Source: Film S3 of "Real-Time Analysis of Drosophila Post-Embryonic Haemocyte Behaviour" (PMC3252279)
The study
The authors take haemocytes (blood cells) out of Drosophila larvae and white pre-pupae, let them settle on coated glass in culture medium (ex vivo), and film their shape, membrane activity and any movement, comparing life stages, surface coatings and Rho GTPase mutants.

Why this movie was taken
It tests haemocytes in the presence of dying tissue. Cells from w1118 white pre-pupae (the lab control strain) were incubated for 1 hour at 25°C on 0.2% gelatine. A piece of gut, dissected out and left to decay separately, was then added, and debris came out of it. Single-panel phase contrast, 63x objective, no fluorescent marker. The caption gives 80 frames at 15 s per frame; the file has 100 frames, so the total duration is uncertain. No clock or scale bar is visible, and the time since the gut was added is not given. The red and green lines are not explained; they are probably cell tracks drawn by hand and are already complete in the first frame. The paper does not say which objects in view are cells and which are debris.

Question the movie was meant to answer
How do pre-pupal haemocytes behave when dying gut tissue and its debris are nearby?

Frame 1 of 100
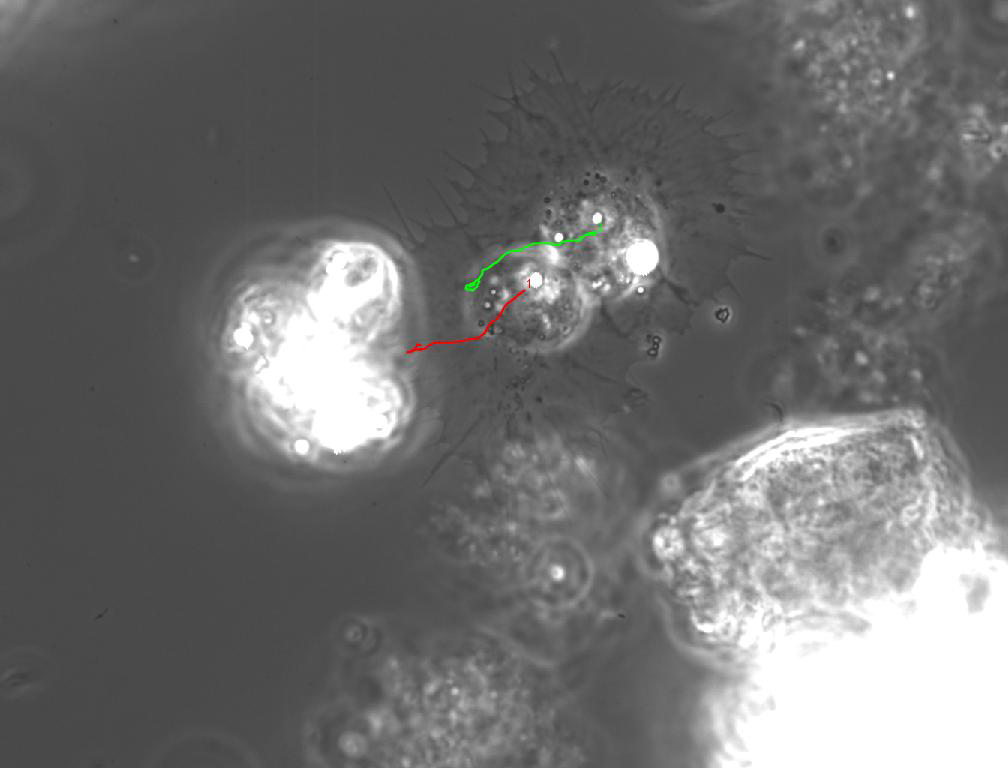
The two spread cells at the centre are probably plasmatocytes, the macrophage-like haemocytes that make up most of the fly's blood cells. Other work shows that at the start of metamorphosis, ecdysone makes these cells more motile and phagocytic, preparing them to clear dying larval tissue. They crawl by pushing out actin-rich lamellipodia, controlled by Rho GTPases such as Rac, and they recognise apoptotic cells through engulfment receptors such as Draper. The experiment asks whether decaying gut and its debris draw out this behaviour on gelatine.

The cells are already firmly attached and active in shape: each has a thick, granular body, and around the pair extends a very thin, broad lamella edged with fine spikes, probably filopodia or retraction fibres. Their margins overlap, so I cannot assign each part of the lamella to one cell. Phase-bright and dark vesicles crowd both bodies; they could be phagosomes, lipid droplets or vacuoles, so earlier feeding is only a guess. The large mass at the lower right is probably gut, with shed debris around it. The lobed, refractile cluster facing the pair is thick and rounded, perhaps dying cells or a tissue fragment. The lamella already reaches toward it, and the pre-drawn tracks run from the cell bodies to near its edge, but one frame shows no movement.

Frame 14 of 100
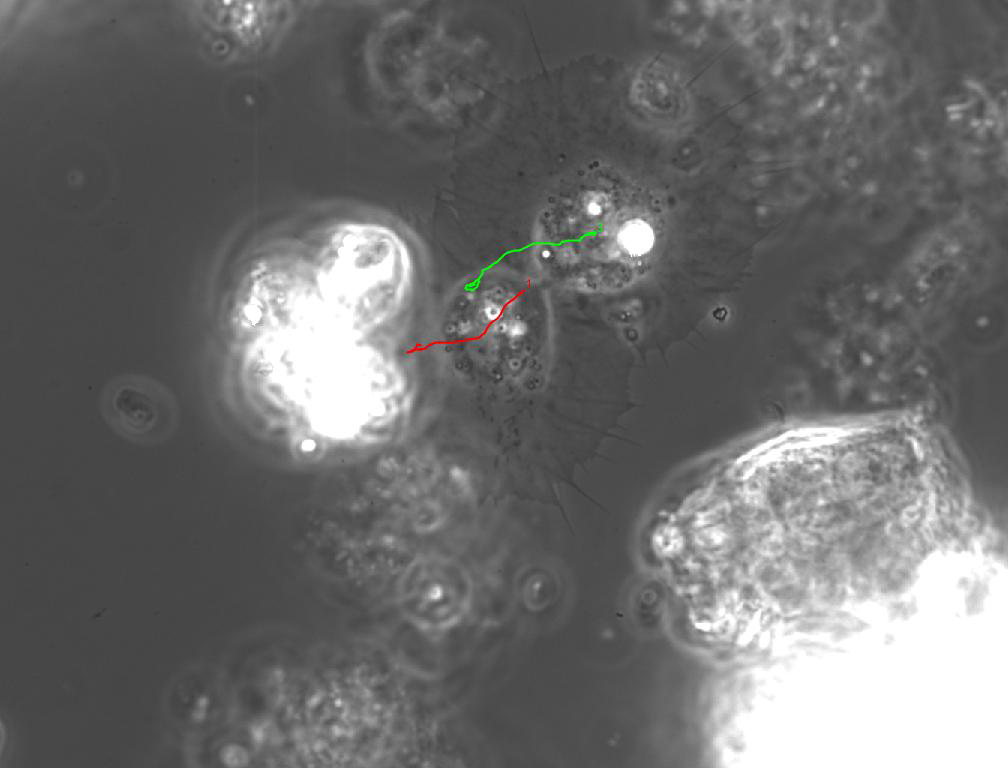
The lower haemocyte has begun to migrate, and its body has moved about a third of its width toward the lobed cluster while its partner stays almost in place. Its vesicles travel with it along the pre-drawn line, which supports reading that line as its track. The move is real crawling: the gut and the specks on the glass hold still, whereas the out-of-focus debris drifts past in the medium.

The two bodies, pressed together at first, now stand apart, so each cell's lamella is easier to assign. The lower cell's sheet fans out below and behind it, with spikes at its trailing margin that are probably retraction fibres still gripping the gelatine. Actin growth in front and myosin contraction behind probably carry the body forward.

The partner keeps its broad lamella, so the two cells are not responding in step. The direction fits attraction to the cluster, but separation after contact, as in contact repulsion between embryonic haemocytes, could also produce it. No engulfment is visible.

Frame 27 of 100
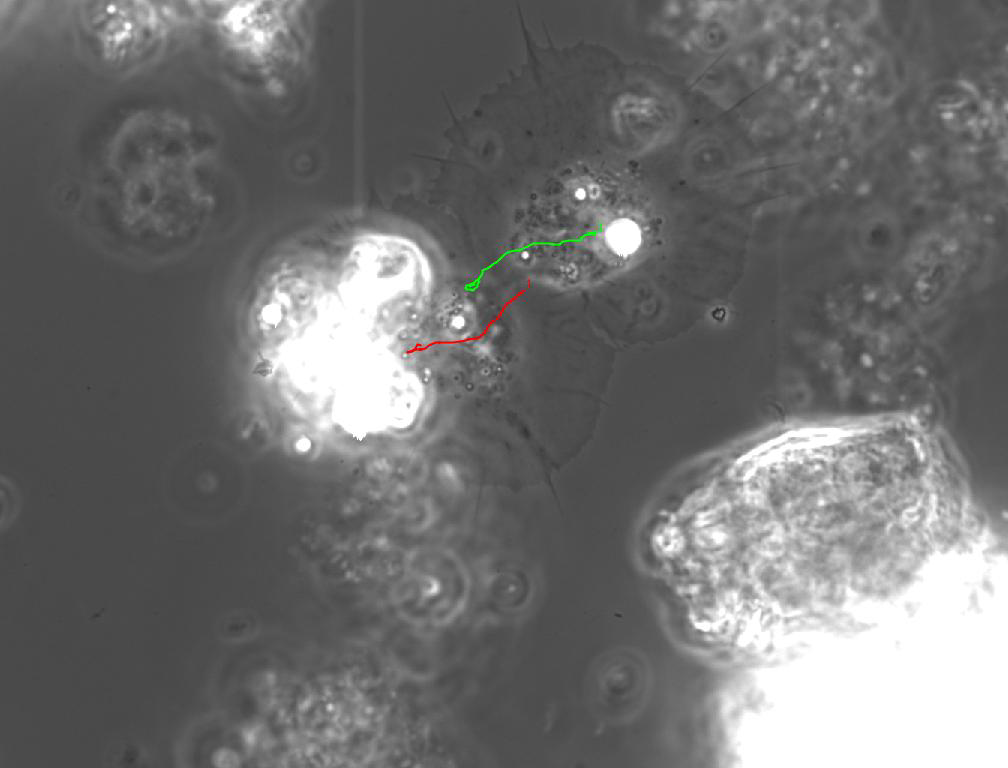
The lower haemocyte has reached the lobed cluster. Its vesicle-filled body thins and loses its bright upper edge, and by the end vesicles sit right at the cluster's rim. Behind it, the spiky lamella has drawn in to a smoother edge stretched to a pointed tip, as expected if a few old adhesions still hold while actomyosin contraction pulls the rear forward.

The cluster itself shifts gradually toward the cell, most clearly in its upper lobe, while the gut and glass-bound specks stay still and floating debris drifts the opposite way. The haemocyte is therefore probably adhering to the cluster and pulling on it, although rolling or shape changes within the cluster could contribute. Engulfment is not visible, and the cluster's bright halo hides the contact.

The partner's body now lengthens and edges the same way, its vesicles moving with it. Because it follows its neighbour rather than retreating, contact repulsion alone is a weaker explanation and a shared attraction more likely.

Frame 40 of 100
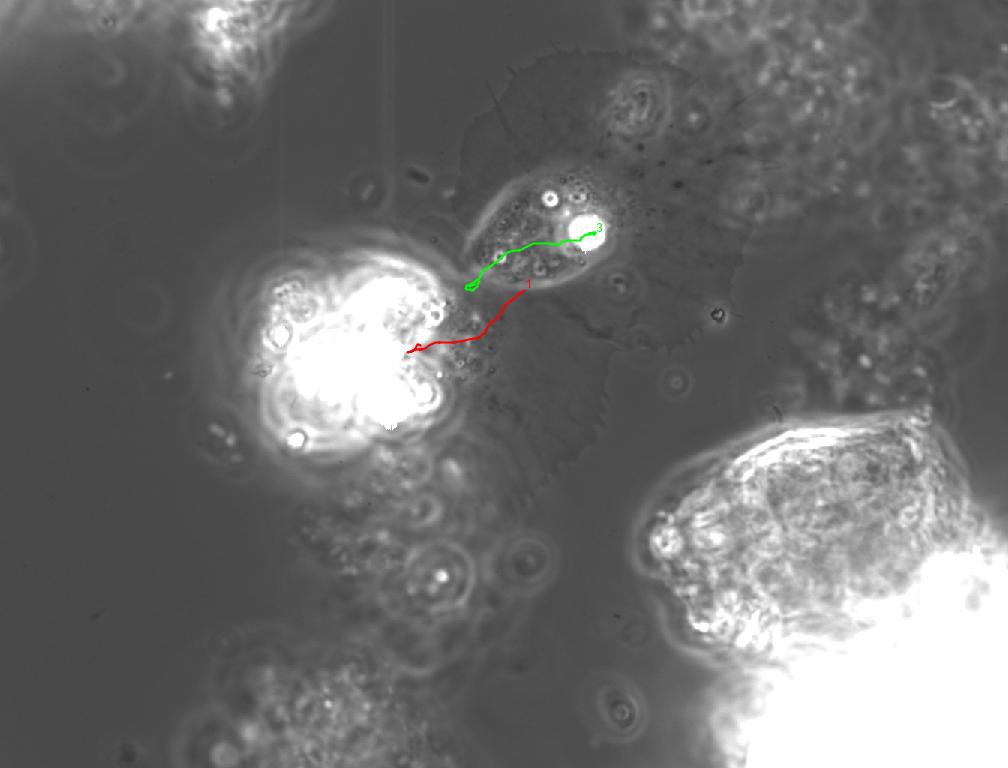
The partner haemocyte has now polarised and is migrating toward the cluster. Its rounded body narrows into a teardrop aimed at the cluster, and its vesicles, including the large bright one, move that way, faster in the second half of the interval. The new bright rim suggests a thicker, tenser body, probably from actomyosin contraction. Its lamella loses its long outer spikes as old adhesions probably release, but much of the sheet stays spread behind it, so the body is advancing within a lamella already laid down.

The lower haemocyte's vesicles have closed up against the cluster, some now at its rim, while its own lamella remains anchored behind. The cluster now deforms more than it travels: its near side bulges toward the cells by about an eighth of a body width and its upper lobe sinks toward the notch where the lower cell sits, but its far rim hardly moves. Local pulling by an attached cell would do this, against the debris drift, although the cluster could also be settling or changing shape by itself. The second cell's approach fits shared attraction, though tension through the overlapping lamellae could also draw it in. Halo still hides the contact, and no engulfment is visible.

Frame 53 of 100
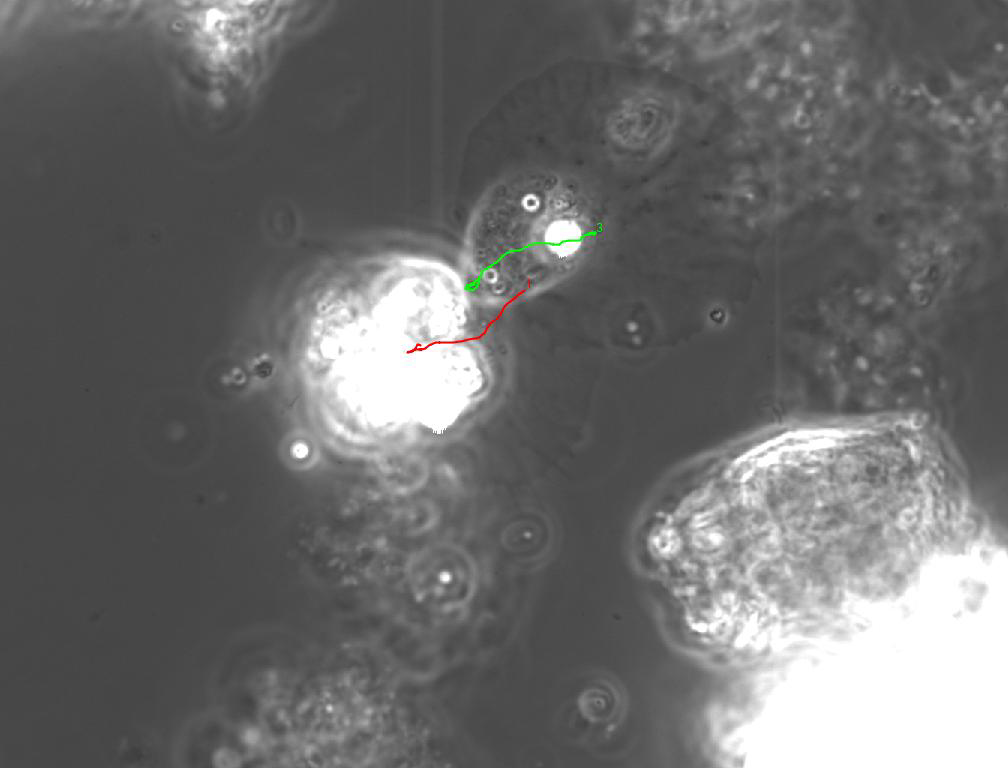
The whole lobed cluster is now drawn onto the two haemocytes, slowly at first and then, in the second half of the interval, by about a third of a body width. Its far rim uncovers a small sphere and a dark speck that both stay in place on the glass, so the cluster has truly moved, and it rounds up as it comes. The lower haemocyte's vesicles disappear against or beneath the advancing lobes, but its thin trailing lamella stays spread on the gelatine with its rear edge almost fixed. A cell that keeps its grip behind while it pulls on the cluster and spreads under or around it would look like this, with myosin contraction supplying the force. The halo hides the contact, and engulfment is still not shown. Rounding could also come from shape change in the cluster itself.

The partner now meets the upper lobe, mostly because the lobe comes to it: the cell's front hardly advances. Its vesicles keep moving forward and its pointed tip broadens into a blunt face, probably as cytoplasm fills a stalled front where it adheres. Its lamella also stays spread with a smoother margin, perhaps anchoring it to the gelatine while it holds the cluster.

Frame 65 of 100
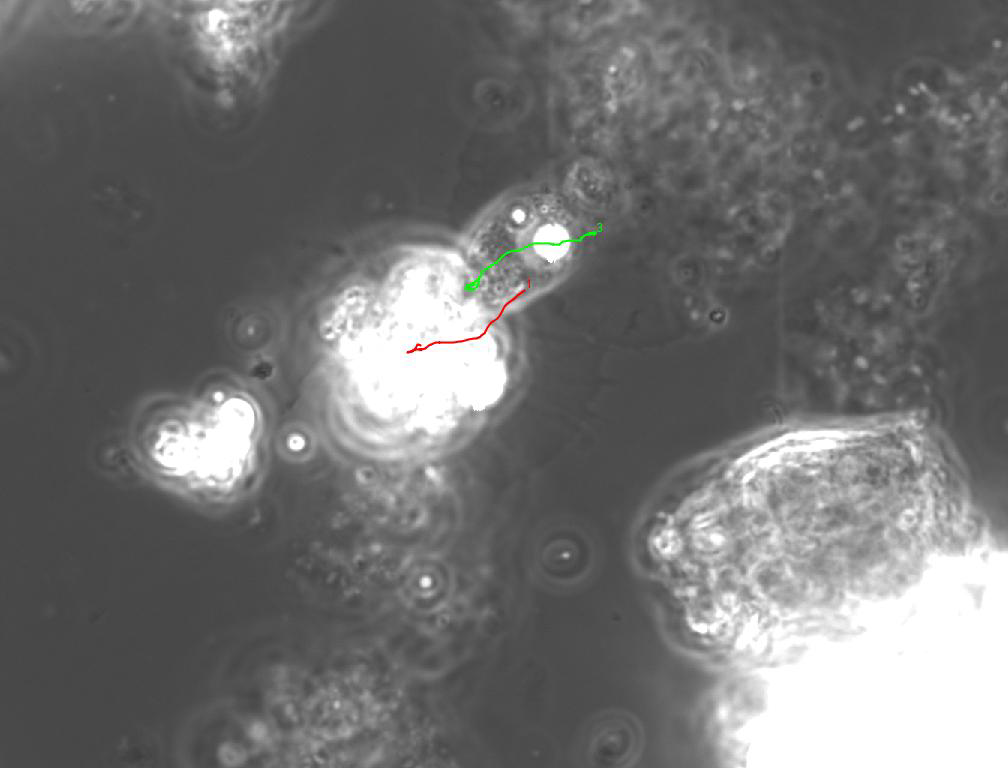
The partner haemocyte presses its body against the cluster while its thin lamella stays spread on the gelatine behind it. The body narrows from a teardrop to a short column with a broad contact face, and its vesicles edge forward. Yet the sheet's rear margin holds its place, and its upper margin can still be followed until a cloud of drifting debris covers much of it. The cell is therefore probably gathering its thick cytoplasm toward the contact by actomyosin contraction, with the outer adhesions kept as an anchor rather than released.

The cluster continues to shift toward the cells, more slowly, and its lower lobe bulges toward the haemocyte side. The lower haemocyte's body can no longer be distinguished from it, but its own lamella still fans out from beneath the cluster's edge with fine marginal spikes, so the cell remains attached to the gelatine. This fits a body beneath or around the lobes, without proving engulfment.

A granular disc that has hovered over the partner's lamella slides to the cell's rear together with the debris cloud. It is probably carried by flow, since the lamella beneath it does not retract. The same current probably brings a second lobed clump over the cells; it sinks into focus beyond the cluster, so the cells did not recruit it.

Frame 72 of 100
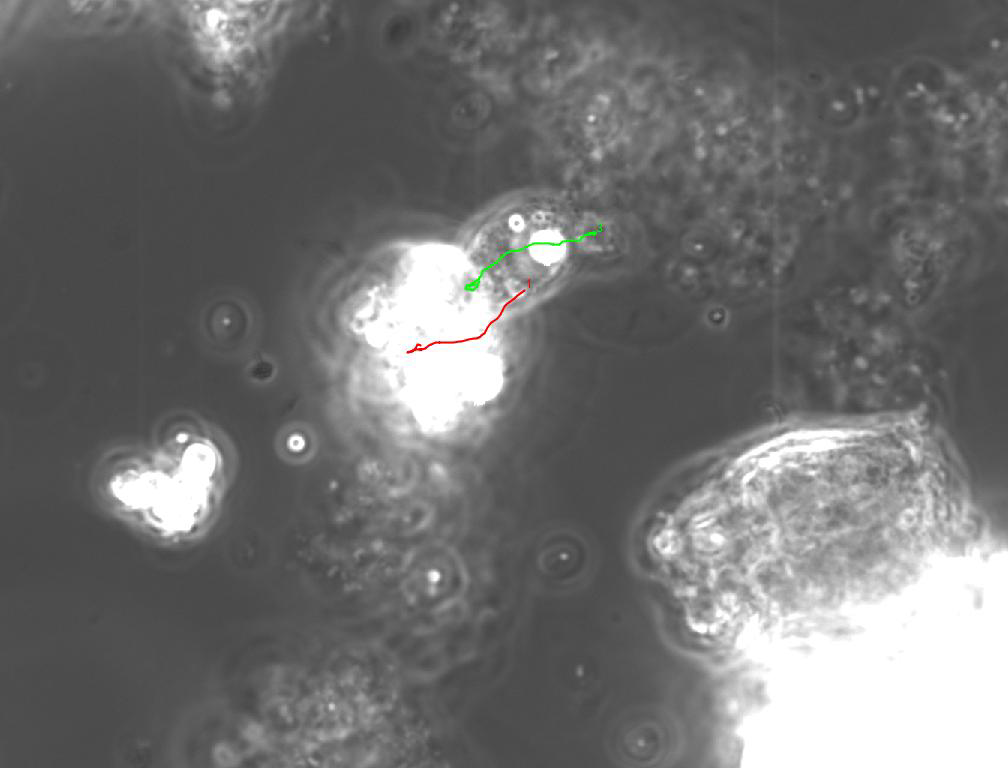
The haemocytes are probably still holding the cluster under tension, while the cluster itself compacts. Its far side, including the granular part of the upper lobe, moves inward by about a fifth of a body width while the side facing the cells barely shifts, and a notch opens between upper and lower lobes. Continued traction against a firm contact would do this, but the far rim also blurs, so tilting or lifting could exaggerate the narrowing.

The partner has nearly stopped advancing: its vesicles shift only slightly and its body becomes a little shorter and rounder against the lobe. Behind it, the thin lamella still ends at the same rear margin, and the lower cell's sheet also remains beside the cluster, so both cells keep their footing on the gelatine. The granular disc passes round the partner's rear and flattens there into what looks like a short granular tail. Because it can be followed step by step, the tail is probably this debris lodged against the cell rather than a part of the cell. Engulfment is still not visible.

The second clump, now in focus, slides away along the glass and slows to a near stop, while the nearby sphere and speck stay put.

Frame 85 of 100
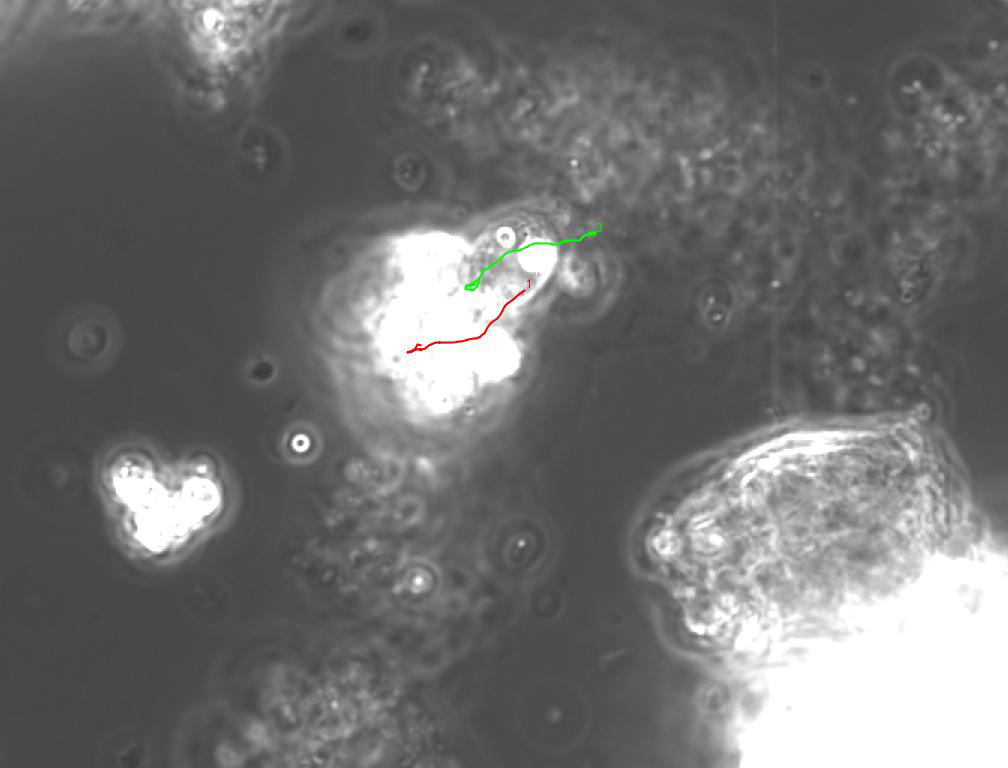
The haemocytes probably continue to gather the cluster into a tighter mass. Its lower lobe swings up and toward the haemocyte side, while its granular far edge draws inward and blurs, although the dark speck nearby stays put. Sustained actomyosin pulling at adhesive contacts could rotate and compact it this way. The two cells' thin lamellae still end at nearly the same margins on the gelatine, which would give such pulling an anchor. The widening blur suggests that part of the cluster is also tilting or rising out of focus, so not all the narrowing need be compaction.

The partner still creeps forward, its vesicles shifting slightly toward the contact as its exposed body shortens. The granular debris at its rear rounds up early into a refractile knob and then slips a little way round the cell's rear. It is probably debris resting on or stuck to the cell, although a bleb cannot be excluded, and its uptake is not visible. The lower haemocyte's body remains hidden and no engulfment is seen.

The second clump turns slightly and then holds its position, so it has probably settled or caught on the surface.

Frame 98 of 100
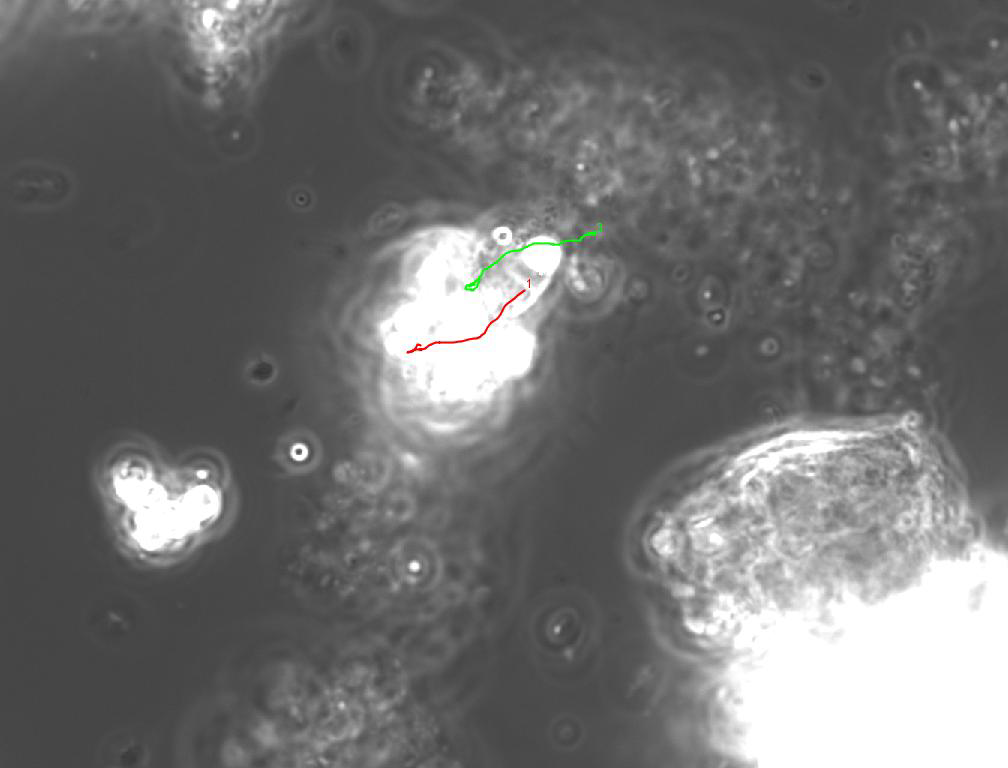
The two haemocytes probably keep their hold on the cluster as it is folded and gathered toward them, but with little further advance of their own. The cluster's granular upper far margin draws in mainly during the first half of the interval. In the second half its lower lobe swings toward the haemocyte side by about a fifth of a body width, while the dark speck on the glass stays put. Broader out-of-focus fringes suggest that it is also rising or tilting, so cell-driven pulling is only part of the possible explanation.

The partner's large bright vesicle barely moves, but its exposed body narrows and its outer rim brightens, consistent with a rounder, tenser cortex. The rear margin of its thin lamella can still be made out, more faintly, close to where it has been, so the cell probably has not let go of the gelatine. The small ring-like body, once within its outline, now sits at the margin, so it may be a surface-bound particle rather than a vesicle. The knob remains behind the cell.

The tracks end in small tangles at or within the cluster, which fits arrest after arrival. The movie therefore shows approach, contact and probable traction; it does not show engulfment.

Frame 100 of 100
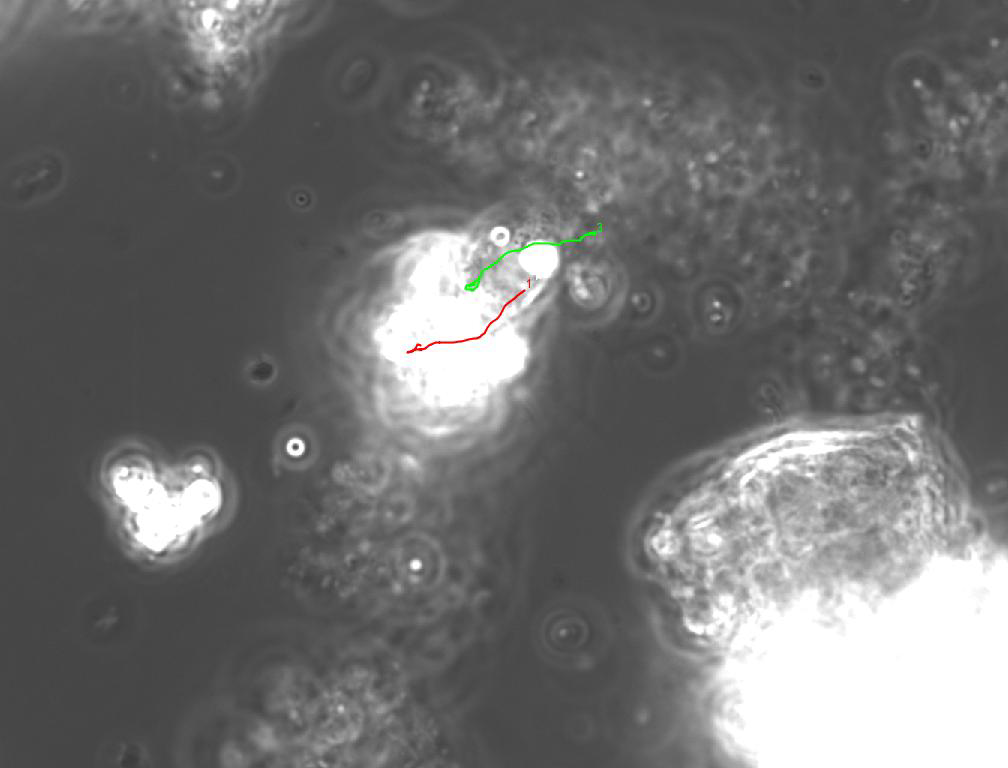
The haemocytes and the cluster probably remain mechanically joined as the movie ends, with little further change. Over these last two steps, the partner's large bright vesicle shifts slightly toward the cluster and looks rounder, while the bright rim along its exposed flank thins. Cytoplasm may be redistributing toward the contact, but a small focal change could give the same look.

The cluster edges slightly away from the haemocyte side, by about as much as the vesicle advances, while the dark speck on the glass and the gut hold still. The pair and cluster may therefore be shifting as one unit, as adhesion would predict, though fluid flow or slight rolling could also cause it. Inward pulling is not visible here, so this interval adds no support for continuing traction.

The lower haemocyte remains hidden. Attraction to dying material remains a plausible reading from two cells and one cluster; whether they would engulf it stays open.

